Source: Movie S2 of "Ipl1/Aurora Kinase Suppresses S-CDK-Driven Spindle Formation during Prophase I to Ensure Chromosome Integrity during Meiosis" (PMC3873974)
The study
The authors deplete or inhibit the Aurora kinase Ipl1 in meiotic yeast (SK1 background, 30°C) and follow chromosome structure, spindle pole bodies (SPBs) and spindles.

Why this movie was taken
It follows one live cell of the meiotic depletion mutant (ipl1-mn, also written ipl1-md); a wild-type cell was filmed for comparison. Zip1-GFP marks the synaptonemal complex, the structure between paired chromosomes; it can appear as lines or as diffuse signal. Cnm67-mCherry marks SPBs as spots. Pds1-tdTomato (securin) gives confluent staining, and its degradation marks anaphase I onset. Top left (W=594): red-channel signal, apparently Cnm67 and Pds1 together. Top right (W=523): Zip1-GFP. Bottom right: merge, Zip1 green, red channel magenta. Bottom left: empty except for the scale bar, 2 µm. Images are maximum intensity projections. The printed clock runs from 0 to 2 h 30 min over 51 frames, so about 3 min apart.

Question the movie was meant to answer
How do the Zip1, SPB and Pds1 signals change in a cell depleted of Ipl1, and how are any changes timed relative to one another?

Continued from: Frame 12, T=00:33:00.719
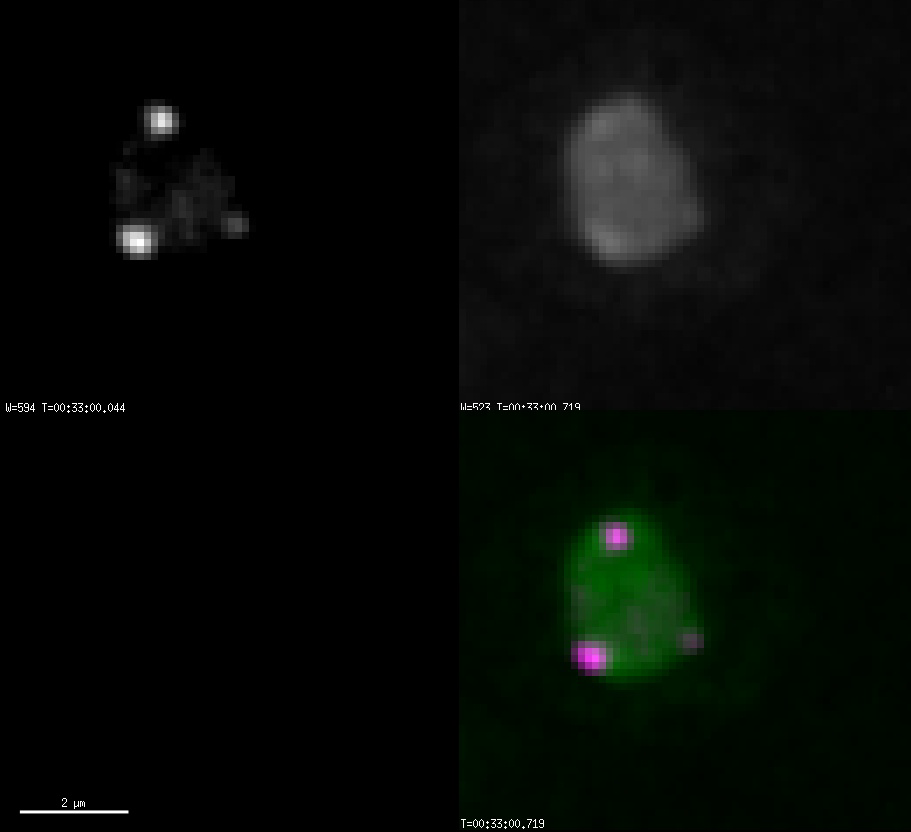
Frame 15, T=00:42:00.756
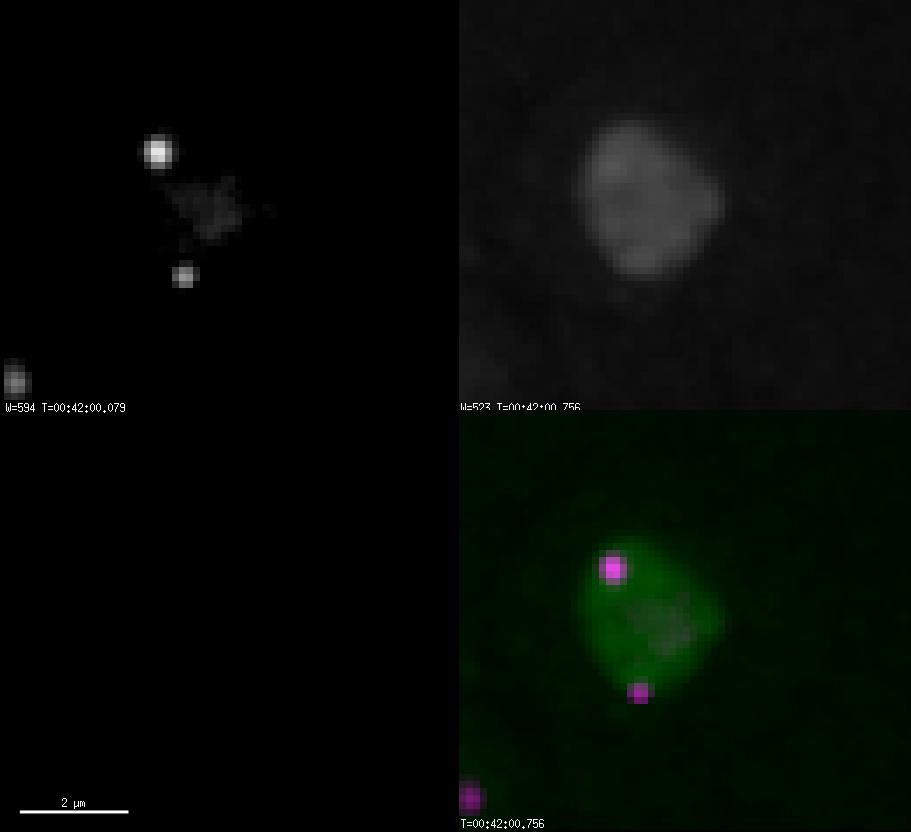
The synaptonemal complex has now largely dispersed, with the SPBs still apart and Pds1 still present. Zip1 showed weak patches again at 36 min, but its signal was nearly even at 39 min and is again mostly even at 42 min, with only faint texture near the SPBs. Zip1 has left the chromosome axes for the nucleoplasm, and total nuclear Zip1 is down by about 70% since the start. In other work Zip1 is actively degraded during final disassembly (PMC9939684), so destruction probably accompanies release, with some bleaching. Dispersal trails SPB separation by at least 30 to 40 min.

The spindle probably stays bipolar: SPB spacing goes from about 2.3 to 2.8 and back to 2.35 µm while the axis swings one way and then back by nearly 60°, consistent with tilting and nuclear turning.

Pds1 remains in a patch off the SPB axis, so anaphase I has not begun. The third focus recurs: at the tip of a Pds1 strand at 36 min, clearly at 39 min and as a trace at 42 min, each time at the pointed nuclear corner. A body anchored there, perhaps Cnm67-containing, could be pulling the envelope, though a Pds1 focus is possible. The spot newly seen well outside this nucleus is probably a neighbouring cell's SPB.

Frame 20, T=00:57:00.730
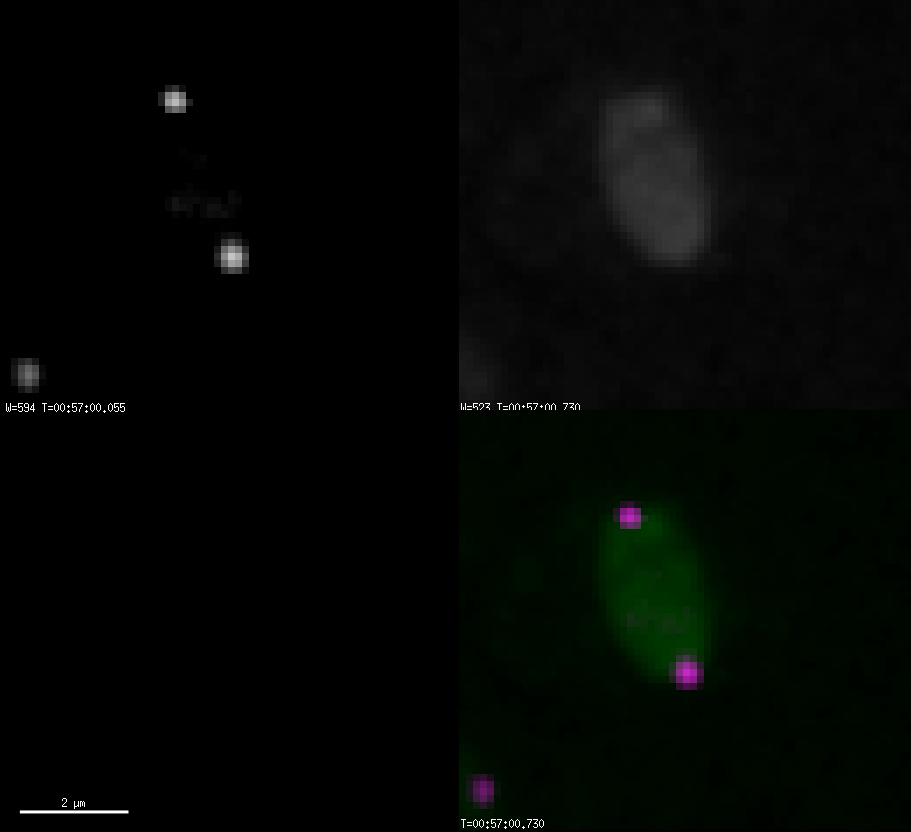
The cell holds a longer bipolar spindle in a drawn-out nucleus, with dispersed Zip1 and very little visible Pds1, but it has not entered anaphase I. SPB spacing rises from about 2.3 to 3.3 µm by 45 min, then stays near 3.1 µm as the axis swings. Much of that jump may be lost tilt, since 3.4 µm was reached at 3 min. The nucleus becomes a narrow oval with SPBs at its ends, as expected if the spindle stretches a closed envelope.

Pds1 is clear at 45 min, drops sharply by 48 min, then stays at the detection limit. Real loss would free separase and let the spindle elongate, which does not happen, so focus, bleaching or a display threshold may hide Pds1 that remains.

Zip1 stays nearly even and keeps falling, though more slowly, to under a quarter of its starting amount. That confirms lasting dispersal and fits continuing turnover, with some bleaching. The corner focus is clear at 45 min and still just visible at 48-51 min, when Pds1 is almost gone, then disappears as the nucleus loses its corner. A Cnm67-containing body fits that better than a Pds1 focus.

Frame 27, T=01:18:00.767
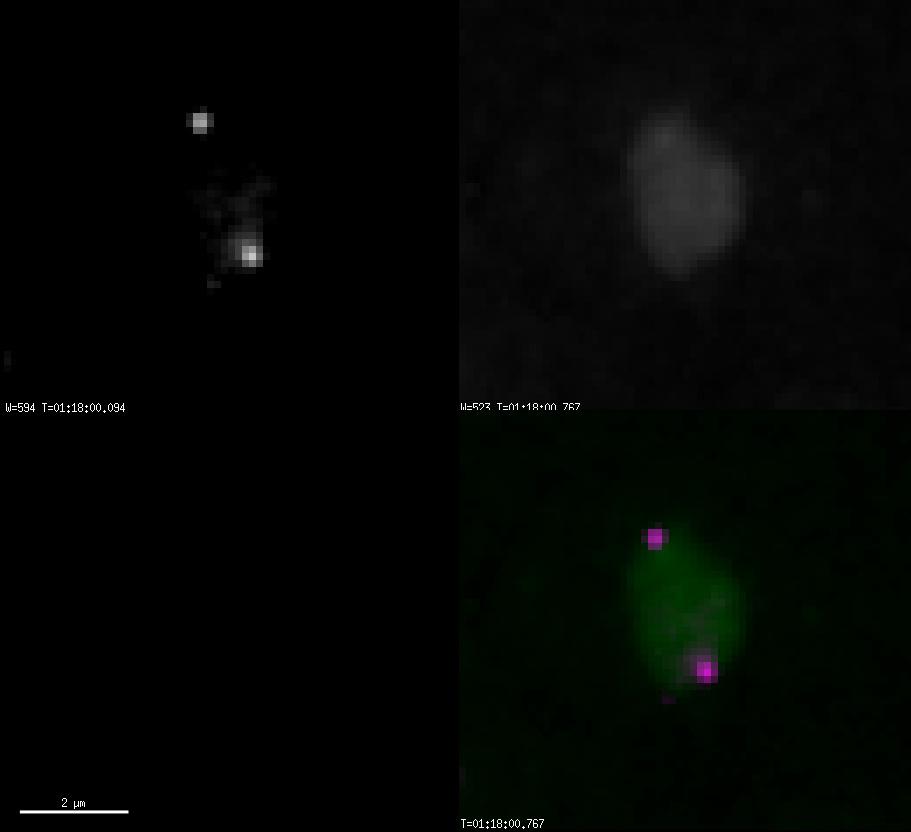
The cell is still before anaphase I, with a short bipolar spindle turning in a nucleus that retains Pds1 and dispersed Zip1. SPB spacing drops from 3.1 to about 1.65 µm by 63 min, then recovers to 2.6-2.7 µm by 75-78 min. At the minimum one SPB overlies the nuclear interior, so the spindle most likely tilted out of plane and swung back, though transient shortening could contribute. The nucleus also becomes broader, as expected if a tilted spindle no longer stretches its visible outline.

Pds1 reappears as a haze near this SPB at 63-69 min, dips at 72 min and returns by 75-78 min. The faint stretch from 48 to 60 min was therefore not completed destruction; movement through focus near the display threshold is likelier. In other work securin promotes separase loading onto the mitotic spindle (PMC5880407), which might explain the bias toward one pole.

Zip1 stays even, without tracts returning, and its total has almost stopped falling. The pointed nuclear corner returns with its small focus at the tip, visible from 66 to 78 min, including 72 min when Pds1 haze is almost absent. A small Cnm67-containing body attached to the envelope fits this best, but its identity is unproven.

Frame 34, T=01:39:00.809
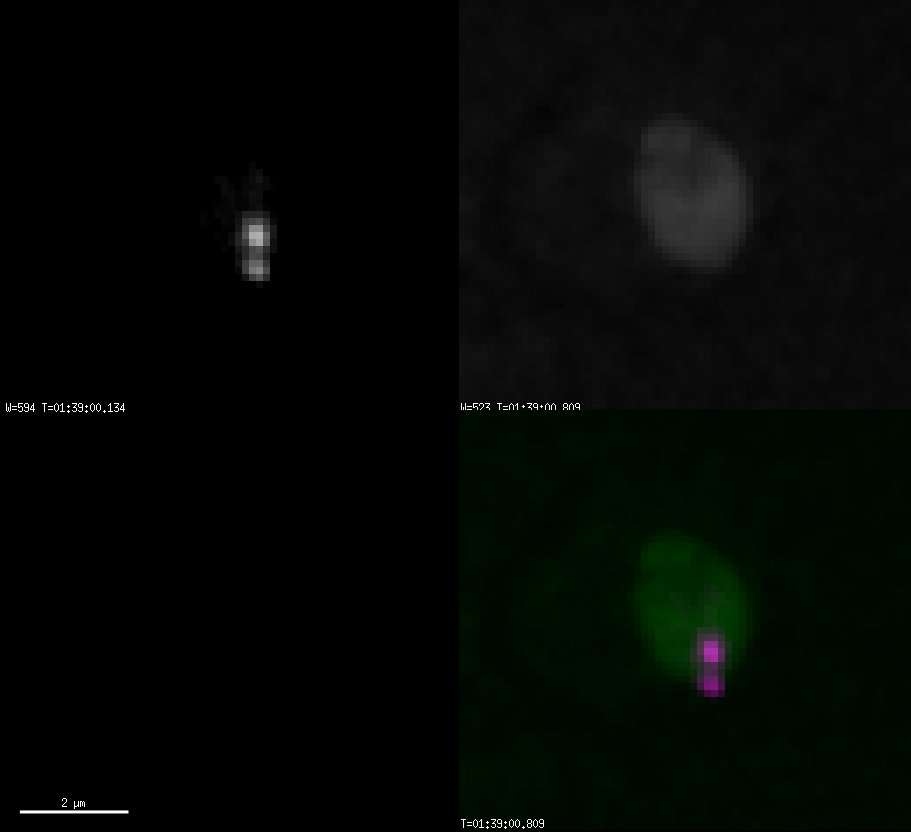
The cell is still before anaphase I, and one pole of its bipolar spindle has probably left the imaged depth. SPB spacing first grew from about 2.6 to 3.1 µm by 84 min. The distant Cnm67 spot then dimmed at its own pole: about half as bright at 87 min, a bare trace in almost the same place at 90 min, and gone by 93 min. Fading in place fits a pole tilting out of focus better than a collapsing spindle, which would carry it toward its partner.

A smaller third focus now lies 0.6-0.7 µm from the near SPB, beyond it on the nuclear edge. It shared the nucleus with both SPBs at 81-87 min, so it is not the distant SPB arriving. It also persists at 93 min when Pds1 haze is almost undetectable, so an extra or fragmented Cnm67 structure is likelier than a Pds1 focus. It continues the focus seen at the nuclear corner a few minutes earlier.

Pds1 haze is clear at 81-87 min, dips at 93 min and is back at 96-99 min. Zip1 remains dispersed, with slight unevenness but no tracts re-forming.

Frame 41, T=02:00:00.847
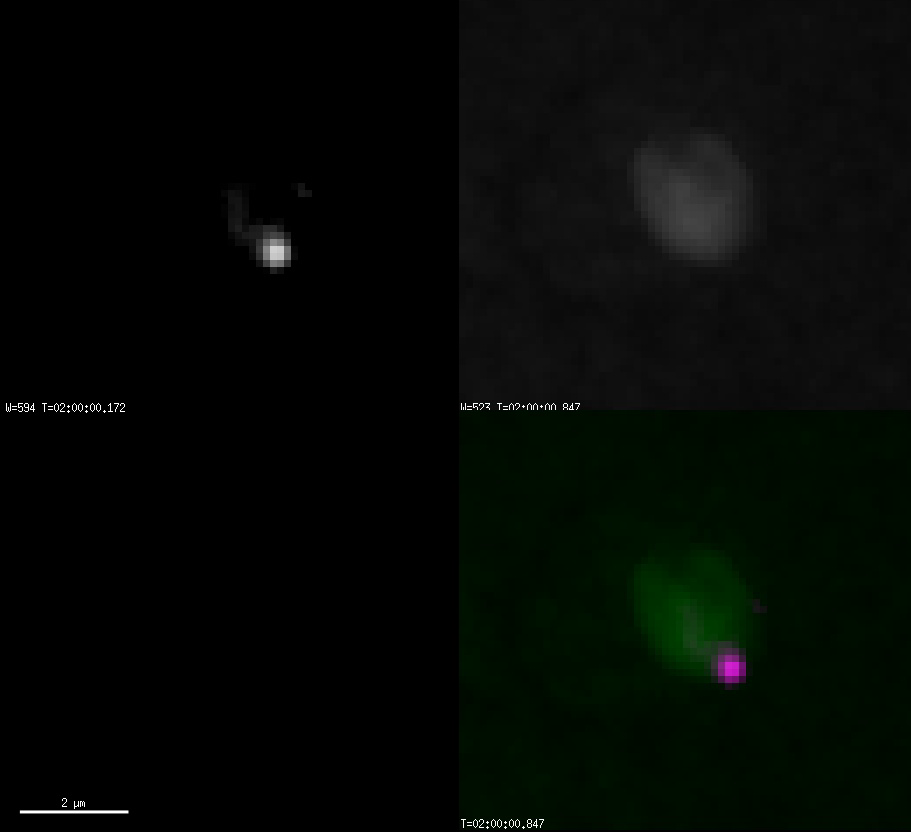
The cell remains before anaphase I at 2 h, and the small Cnm67-like focus has moved away from the bright SPB along the nuclear edge. The two stayed about 0.4-0.6 µm apart until 111 min, then lay about 0.8, 1.0 and 1.25 µm apart at 114, 117 and 120 min as the small focus dimmed almost to background. That mobility shows a separate body, perhaps a fragment or an extra plaque-containing structure. It was present earlier beside two full SPBs, so it is not the partner SPB re-separating.

The distant SPB stays nearly invisible, but faint specks at the opposite nuclear tip at 102-108 min, about 2.4 µm away, suggest that it is still there and out of focus, so spindle collapse is unlikely. The nucleus has become smaller and rounder, its visible outline about a third smaller in area than in the first hour.

Pds1 haze strengthened around the near pole at 102-108 min and a thin strand remains at 120 min, so its destruction is not established. Zip1 stays dispersed at a steady level, but a notch opposite the SPB suggests an excluded region, possibly the nucleolus, or an envelope fold.

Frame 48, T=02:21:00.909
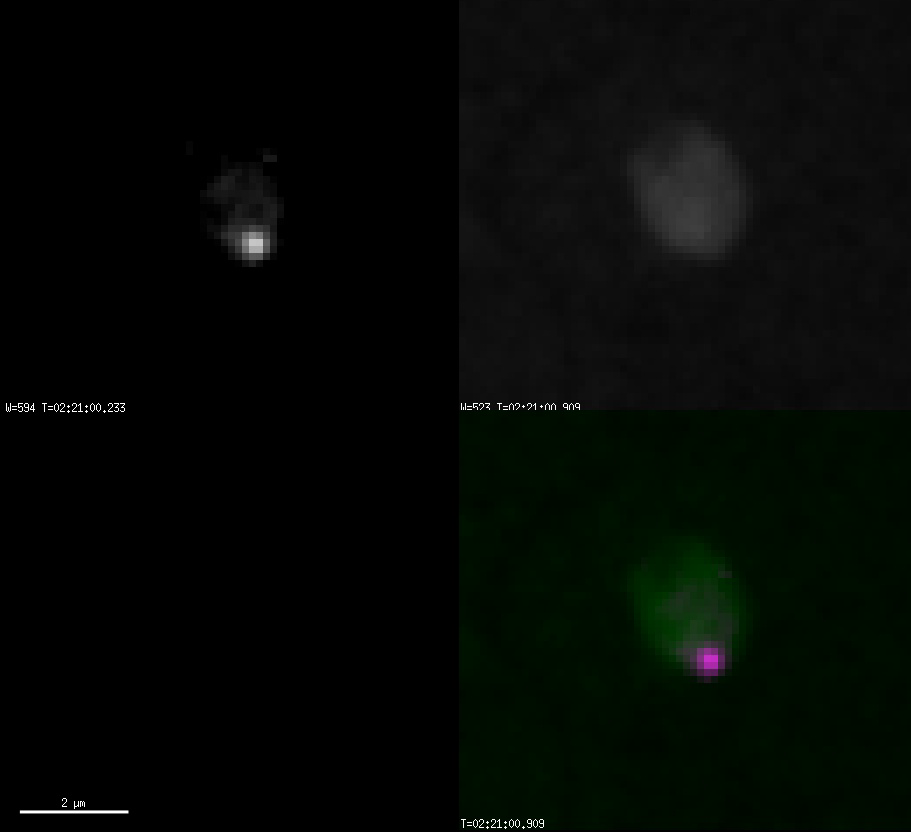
The cell is still held before anaphase I, now more than 2 h after its SPBs were first seen apart. Pds1 had thinned to a strand at 120 min, but from 123 min it again marks part of the nucleus next to the bright SPB, and it is still there at 141 min. The low signal was therefore not the start of its destruction, and separase is probably still restrained. Pds1 shifts between patches and curved or ring-like shapes around a weaker interior, perhaps reflecting chromatin or nucleolar exclusion, though signal near the detection limit could give similar shapes.

The small Cnm67-like focus has not faded away as its dimming suggested. It remains near the nuclear edge, its distance from the bright SPB fluctuating between about 1.3 and 1.75 µm with no sustained elongation. A Cnm67 fragment or extra plaque drifting on the envelope fits, as this body was seen earlier beside both SPBs. The distant SPB leaves only faint specks at its own side of the nucleus, at 132 and 141 min.

Zip1 stays dispersed, with no re-formed tracts, and its level has been flat for about an hour. The notch largely fills by 123 min, so it was probably a passing nuclear shape or orientation.

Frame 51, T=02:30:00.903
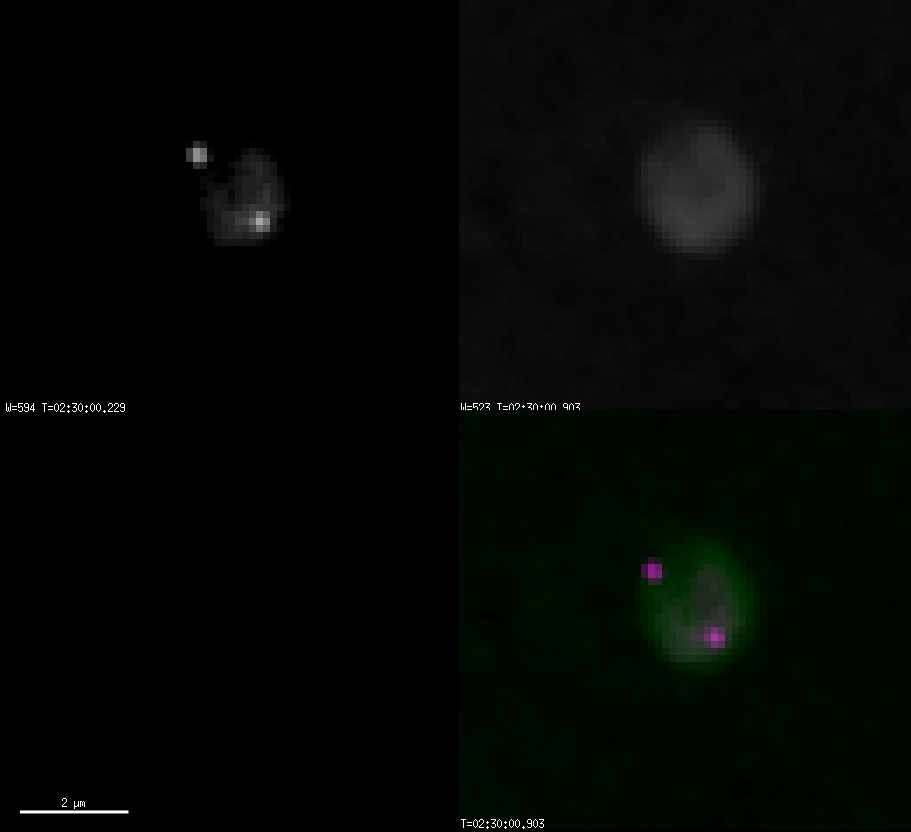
The cell ends the movie still before anaphase I, and its bipolar spindle looks intact. A second bright Cnm67 spot reappears at the nuclear edge by 144 min and stays through 150 min, about 1.7-1.8 µm from the first. It brightened where only a trace was visible at 141 min, so the distant SPB returned to focus as the nucleus turned. The spindle still looks short because it is tilted or sits in a smaller, rounder nucleus. The small third focus is a separate faint speck at 144 min and is not seen after that; its identity stays open.

Pds1 persists, and by 150 min its haze is the strongest since the first half hour, so the cell is keeping or remaking securin. Zip1 remains dispersed at a steady level.

In this Ipl1-depleted cell, SPBs were apart by 3 min, synaptonemal complex dispersed at roughly 33-42 min, and Pds1 outlasted both. In the study's wild-type film the SPBs separate only after Zip1 tracts have gone. Ipl1 probably helps hold SPBs together until disassembly, and may also speed Zip1 removal; either change would reverse the order, and one cell of each strain cannot separate them.

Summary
In meiotic prophase I, synaptonemal complex joins homologous chromosomes while duplicated SPBs stay side by side. Normally the complex disassembles, SPBs separate into a bipolar spindle, and APC/C then destroys Pds1 to trigger anaphase I. In this Ipl1-depleted cell the order of the first two steps was reversed. At 0 min one Cnm67 spot lay beside thick Zip1 tracts; by 3 min two spots were about 3.4 µm apart with the tracts still present. For the next 30 min synapsed chromosomes kept rearranging in a turning nucleus, with SPBs about 2.2-2.8 µm apart. Zip1 tracts faded gradually and dispersed at about 33-42 min, while total Zip1 fell by about 80% in the first hour and then levelled off. From 42 to 150 min the cell kept diffuse Zip1 and weak, fluctuating Pds1 without sustained spindle elongation. One SPB faded in place at 87-93 min, probably out of focus; two bright spots, about 1.7 µm apart, were back by 144 min. The nucleus became about a third smaller in outline and rounder.

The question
The movie answers this partly. SPBs were apart by 3 min, with Zip1 still in tracts at 24 min and partly at 27-30 min. Zip1 dispersal followed 30-40 min later (33-42 min). Pds1 outlasted both: it weakened steeply over the first 48 min and fluctuated near the detection limit, but was back by 63 min and clear at 150 min, so anaphase I was not captured. The second SPB could have been hidden at 0 min, making the lag a minimum. In the study's wild-type film the order is opposite: Zip1 tracts are gone by 27 min, a pair of SPBs appears at 39 min only 1.4 µm apart, and the SPBs are 5 µm apart with Pds1 much reduced by 120 min, about 80 min after separation. The study's *ndt80Δ* films agree: most nuclei show one compact tubulin focus, whereas many *ndt80Δ ipl1-md* nuclei contain bar-like spindles. Together these fit Ipl1 restraining spindle formation in prophase. Slower Zip1 removal could add to the reversal, since Ipl1 is also linked to complex destruction (PMC7029635). One cell of each strain cannot set the typical lag.

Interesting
1. The cell spends nearly 2.5 h with separated SPBs without anaphase I, against about 80 min in the wild-type cell. Faulty kinetochore attachments, an active checkpoint, low APC/C-Ama1 or Cdc20 activity, or light damage could hold it. Persistence is fairly certain, the cause unknown. Test with *mad2Δ* in Ipl1-depleted cells, labelled kinetochores and lower light doses.

2. Zip1 falls quickly for an hour, then a nuclear remainder stays level from about 84 to 150 min. Bleaching alone should not stop, so loss may end at a protected or resynthesised pool. In the wild-type film Zip1 fades from view within minutes of dispersal, but display scaling differs. I am moderately confident of the plateau. Test with photoconvertible Zip1, cycloheximide chase and western blots.

3. A small third red-channel focus recurs from 33 to 144 min at the nuclear edge, often at a pointed corner, and coexists with both SPBs. It persists when Pds1 haze is nearly absent, so a Cnm67 fragment or extra plaque is likelier than a Pds1 focus. Confidence in its identity is low to moderate. Test with separately coloured Cnm67 and Pds1, Spc42 and tubulin markers, and electron tomography.

